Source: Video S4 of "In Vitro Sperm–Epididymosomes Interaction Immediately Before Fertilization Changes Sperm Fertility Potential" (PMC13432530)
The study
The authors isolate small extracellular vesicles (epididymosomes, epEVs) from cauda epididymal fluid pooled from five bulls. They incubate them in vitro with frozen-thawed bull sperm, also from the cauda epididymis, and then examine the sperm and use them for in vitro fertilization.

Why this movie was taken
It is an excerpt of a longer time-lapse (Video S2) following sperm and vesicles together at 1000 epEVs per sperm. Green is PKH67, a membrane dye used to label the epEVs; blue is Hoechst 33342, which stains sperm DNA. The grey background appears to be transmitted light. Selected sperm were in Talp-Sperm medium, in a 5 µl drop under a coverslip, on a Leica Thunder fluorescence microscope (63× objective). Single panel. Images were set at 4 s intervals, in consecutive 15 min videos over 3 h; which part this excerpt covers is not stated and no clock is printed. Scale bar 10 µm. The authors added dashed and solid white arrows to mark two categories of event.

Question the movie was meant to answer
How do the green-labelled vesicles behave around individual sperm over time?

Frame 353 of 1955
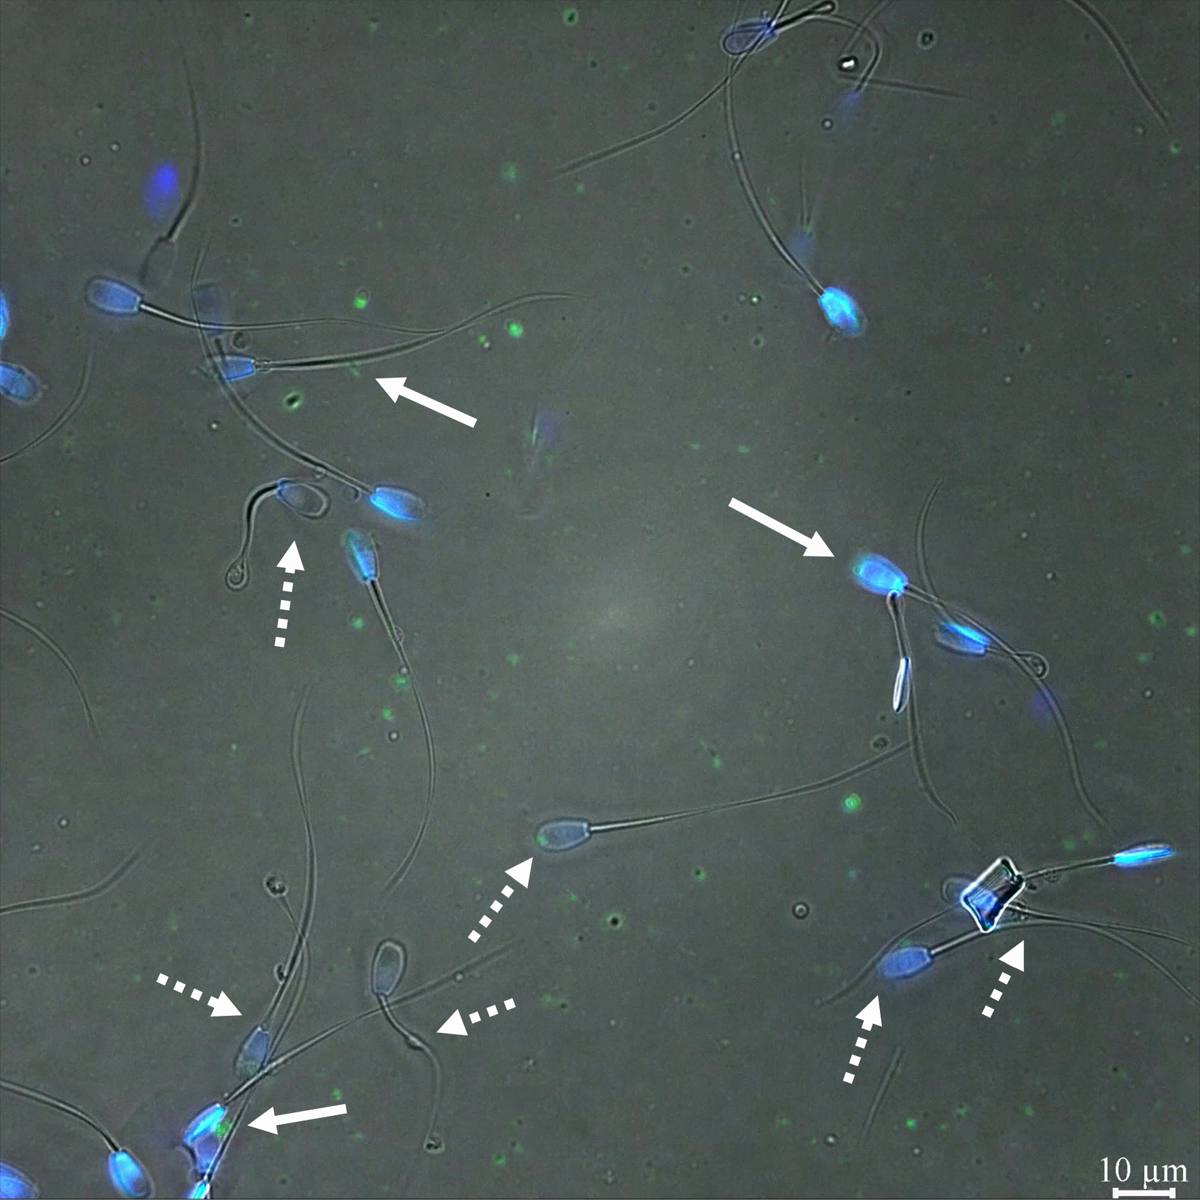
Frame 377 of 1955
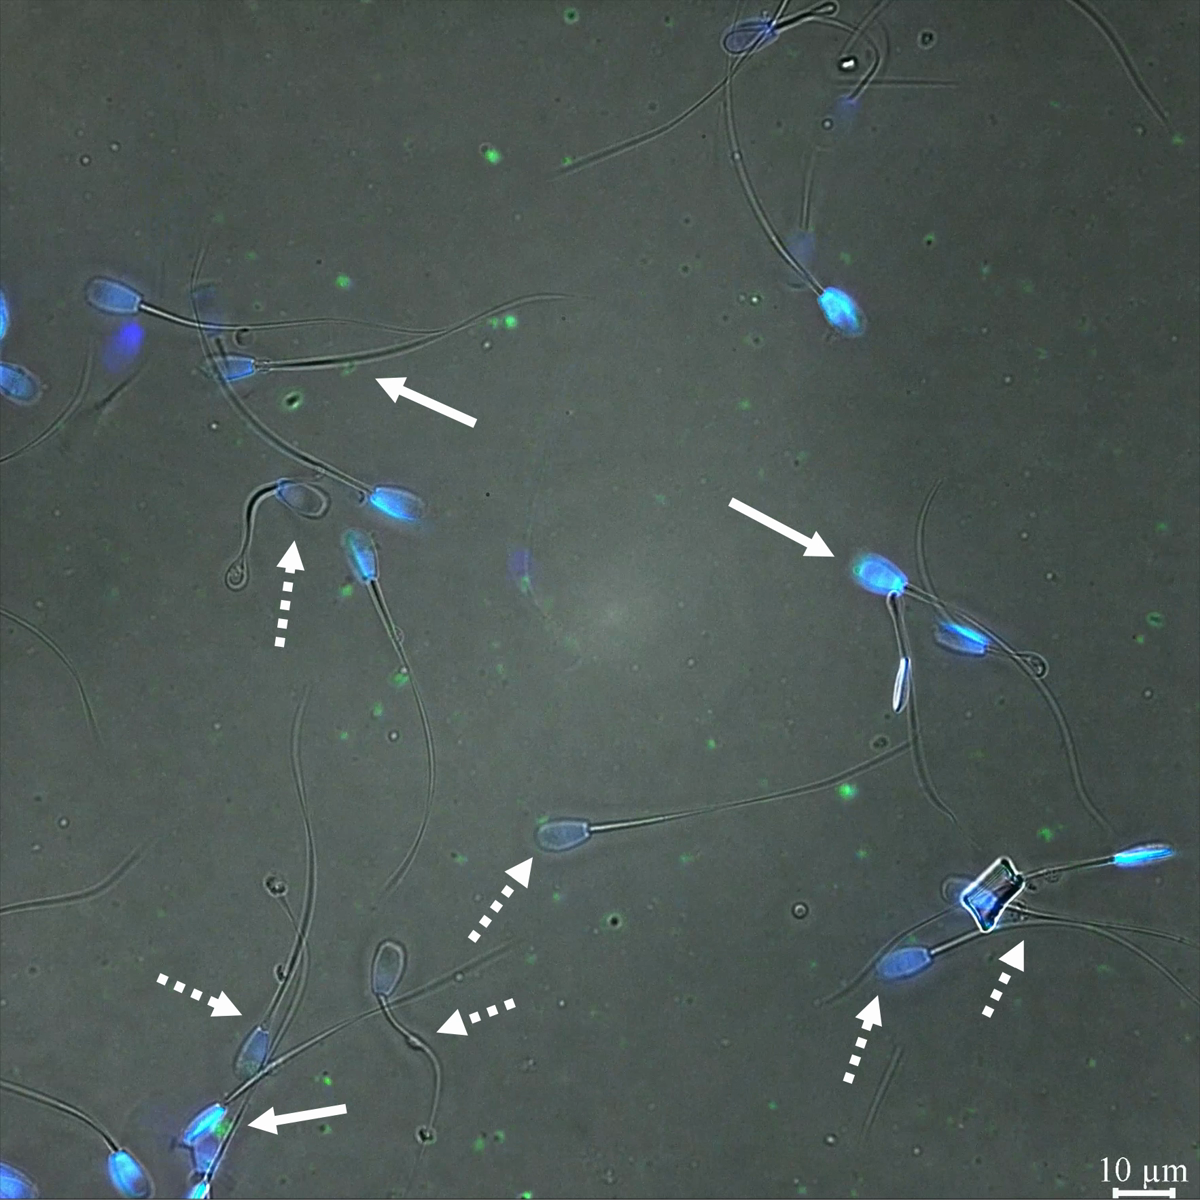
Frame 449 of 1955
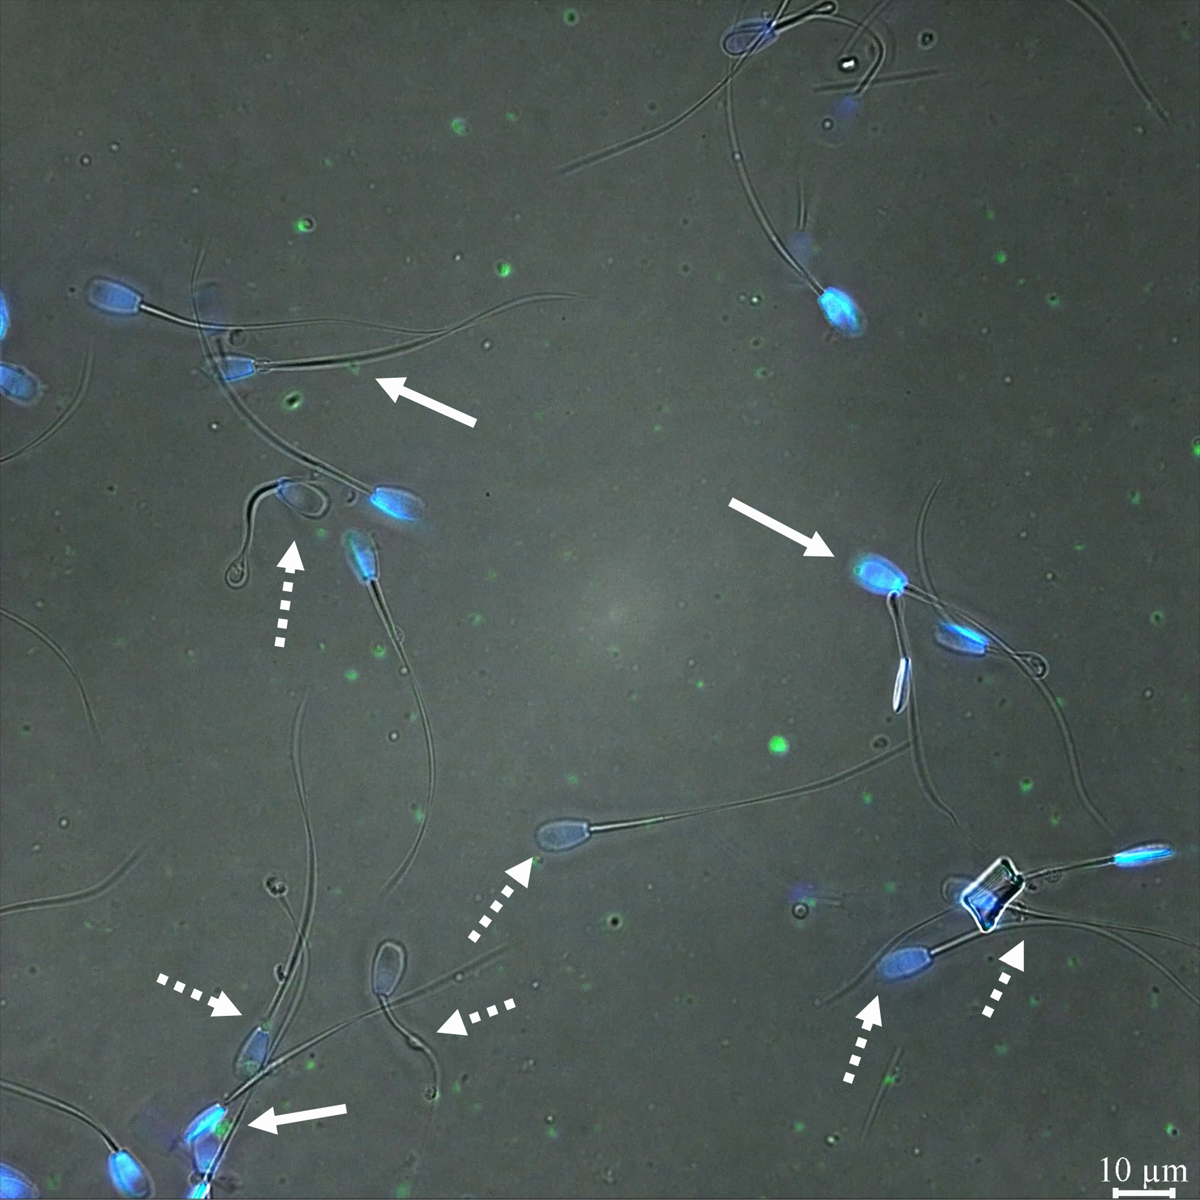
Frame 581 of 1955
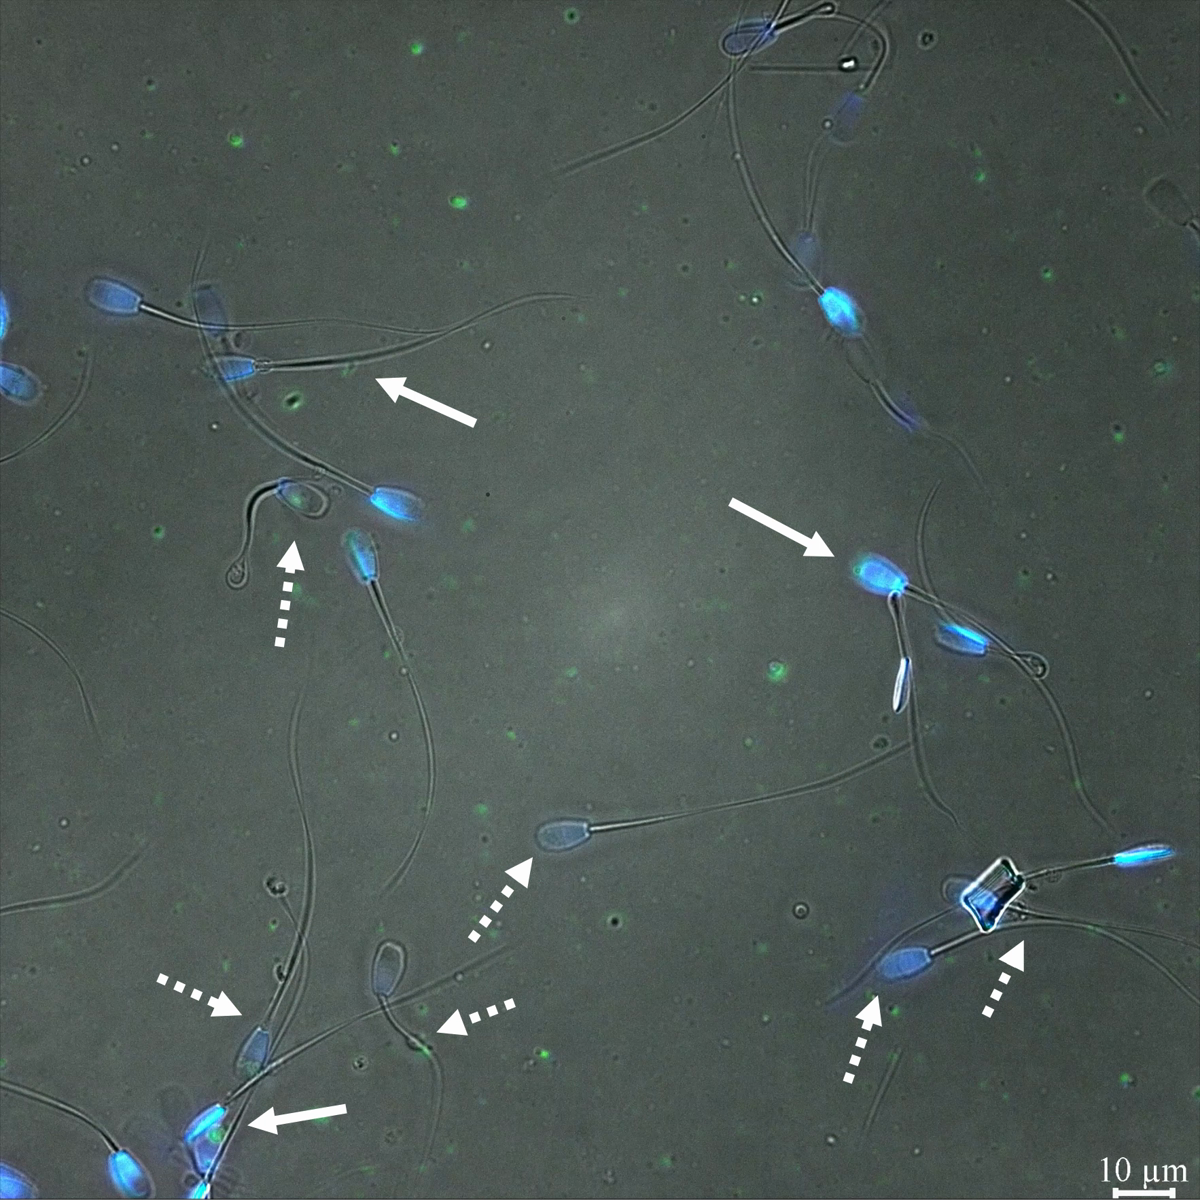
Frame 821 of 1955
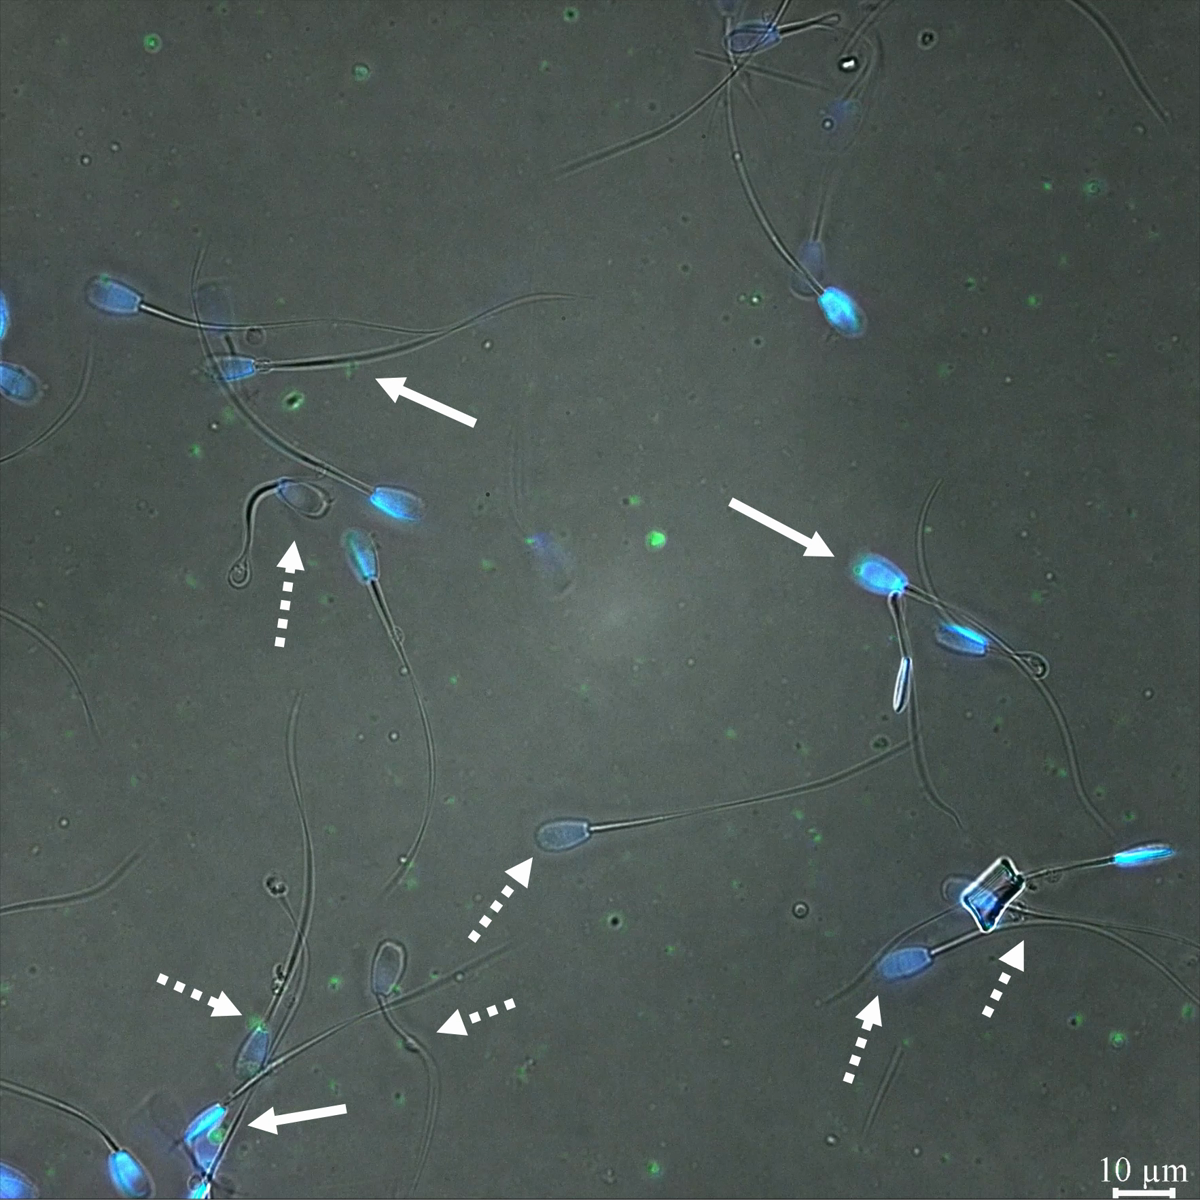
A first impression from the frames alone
Green-channel signal over resident heads tracks residence in the field, so it may be light-altered Hoechst rather than vesicle dye. Seen: long-resident heads combine Hoechst with a diffuse PKH67-channel signal, whereas sperm that have just entered show almost pure Hoechst. The cleanest case is frame 1361. A newly arrived head has Hoechst and outline nearly superimposed, so channel lag is small, and it still lacks the diffuse signal of the adhered head beside it. All cells presumably shared the same vesicle suspension, so incubation time alone should not separate them. Known: Hoechst-type dyes can be converted by UV light into blue-excited, green-emitting forms. Inference: repeated illumination of stationary heads could create a signal that resembles dye transfer. Against this, the signal was already present at frame 1 and hardly changed, so conversion would have to be near saturation from earlier videos. Alternatives are transfer to membrane-damaged cells, autofluorescence, or focus differences.

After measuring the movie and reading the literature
Green glow in sperm heads: vesicles or DNA dye?
In one recording, sperm lying in the field show green over their DNA that rises slightly in 12 of 13 heads while the blue DNA dye fades, and the brightest sperm swimming through show none; light-altered DNA dye could explain this, but no control tests it and damaged cells taking up green dye is nearly as likely.

No Hoechst-only time-lapse, dark control field or viability dye exists for this recording, so the cause cannot be tested here. What follows separates what is seen from what is inferred.

Vesicles labelled with PKH67 should turn sperm green only where vesicles or their dye arrive. The first reader saw diffuse green over settled heads but not newcomers, and suspected light-altered Hoechst.

The contrast is real for bright swimmers. All 9 of 9 tracks with blue signals of 60-83 counts, from about five sperm, have green within 1.3 counts of zero, and no lag-displaced copy exceeds background. Four resident heads of similar blue carry 19-30 counts. It is less clean for dim swimmers: 17 tracks have median green from -1.5 to 6.9, and the reader's chosen example at frame 1361 has about 7. Green does not simply count time in the field. It rises in 4 of 7 longer swimmer tracks and falls in 3.

In thirteen stable heads blue falls 22-48% over about 10 minutes, while green rises slightly in 12 and falls 1% in one. Green therefore does not behave like Hoechst leaking into the green channel. It follows the blue map in all 11 heads compared and is weak on 3 of 5 sampled tails, which favours a DNA-bound source over a membrane dye. I had also argued that PKH67 spots fade and heads do not. Counting all 27 fixed green objects, 24 lose signal but 3 gain and several barely change, so that argument is weak.

Head M, a coiled-tail sperm, gains about 20 counts of green in place. It is one cell. Per unit of blue its gain is 9 times the median of the other heads, which argues against a single light-driven rate and for a change in that cell.

Hoechst photoconversion is established, including Hoechst 33342 in live nuclei (PMC6392149). It remains my leading explanation at about 42%. Damaged or immotile sperm taking up dye is close behind at about 37%, because staying and not swimming go together here. Vesicle dye transfer is not excluded.

Figures 1, 2, 3 and 5 and the supplement text contain no such comparison or control; the Fig. S3 image could not be displayed. The flow-cytometry result is not challenged: its control is about 2-3% and vesicle groups rise with dose and time. The caution covers diffuse cyan heads in this one field; all the sperm movies are that same field. What is new is at most a possible case of a known dye artefact. The deciding test is Hoechst-only sperm under the same light, with a viability dye and a dark neighbouring field.

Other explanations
1. Cell state: immotile or membrane-damaged sperm take up residual PKH67 or shift Hoechst emission. About 37%. For: residence and immotility are confounded; M's gain (1 of 1) far exceeds other heads under the same light. Against: nuclear pattern; weak tails, 3 of 5. In this experiment's flow control about 2-3% of Hoechst-positive sperm are green, so staining plus the PKH67-in-PBS preparation gives little green there, though that gate is relative and M's viability is unknown.

2. Vesicle cargo or dye transfer. About 12%. For: flow green rises with dose and time; slow fading of some fixed green objects means steady head green does not exclude PKH67. Against: Fig. 2B green is punctate; nuclear pattern.

3. Simple bleed-through. About 3%. Against: 9 of 9 bright tracks without green; green steady as blue fades.

4. Focus, blur, channel lag, display threshold or clipping. About 6%. For: bright residents have 45-51% clipped blue pixels; speed is confounded with freshness. Against: no displaced green copy above background; four residents with 0-2% clipping still show G 19-30.

These may coexist.

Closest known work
Nearest: PMC6392149 (opened). Hoechst 33342 in live U2OS nuclei turns green under a 405 nm laser and gives a false GFP-channel signal. Same dye, artefact type and missing control. Differs: strong focused laser, no sperm or vesicles.

PMC4246133 (opened): Hoechst 33258 converts to a blue-excited green emitter under UV or hydrogen peroxide, in proportion to dose. Fixed fibroblasts.

PMC13420828 (opened): related PKH67 vesicle study in freezing extender; flow used SYTO59, microscopy still Hoechst. No photoconversion passage returned.

PMC6474069, PMC3681974, PMC7264351, PMC11466262: search openings only.

Left as new: only the possible occurrence of this known effect in a sperm-vesicle assay, from one field and unproven.

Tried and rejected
- Channel lag: no displaced green above empty background for bright swimmers. For dim swimmers shifted maxima reach 10, so lag is not excluded there.
- Codec mixing of blue into green: rejected by B 77-96 with G near 0.
- 'PKH67 fades but head green does not': first rested on two spots; the full count of 27 objects is mixed, so I no longer lean on it.
- Single conversion rate: does not fit M with the other 13 heads.
- Wobbling neighbour as a clean negative: withdrawn. Its gain per unit blue (10.1) is above F, J and K (3.3-9.3) by the same method.
- Swimmer green against time in field: mixed, 4 of 7 up, 3 of 7 down; tracks may merge cells.
- Pixelwise green gain against blue loss: inconsistent (r -0.67 to 0.62), affected by clipping.
- Sperm that stops in S3: too dim, B mostly 2-13, G -0.3 to 7.
- Head N (G falls 64%) and the coiled head at x290, y510 moved; not used.
- A check returned nothing; rewritten as a check.

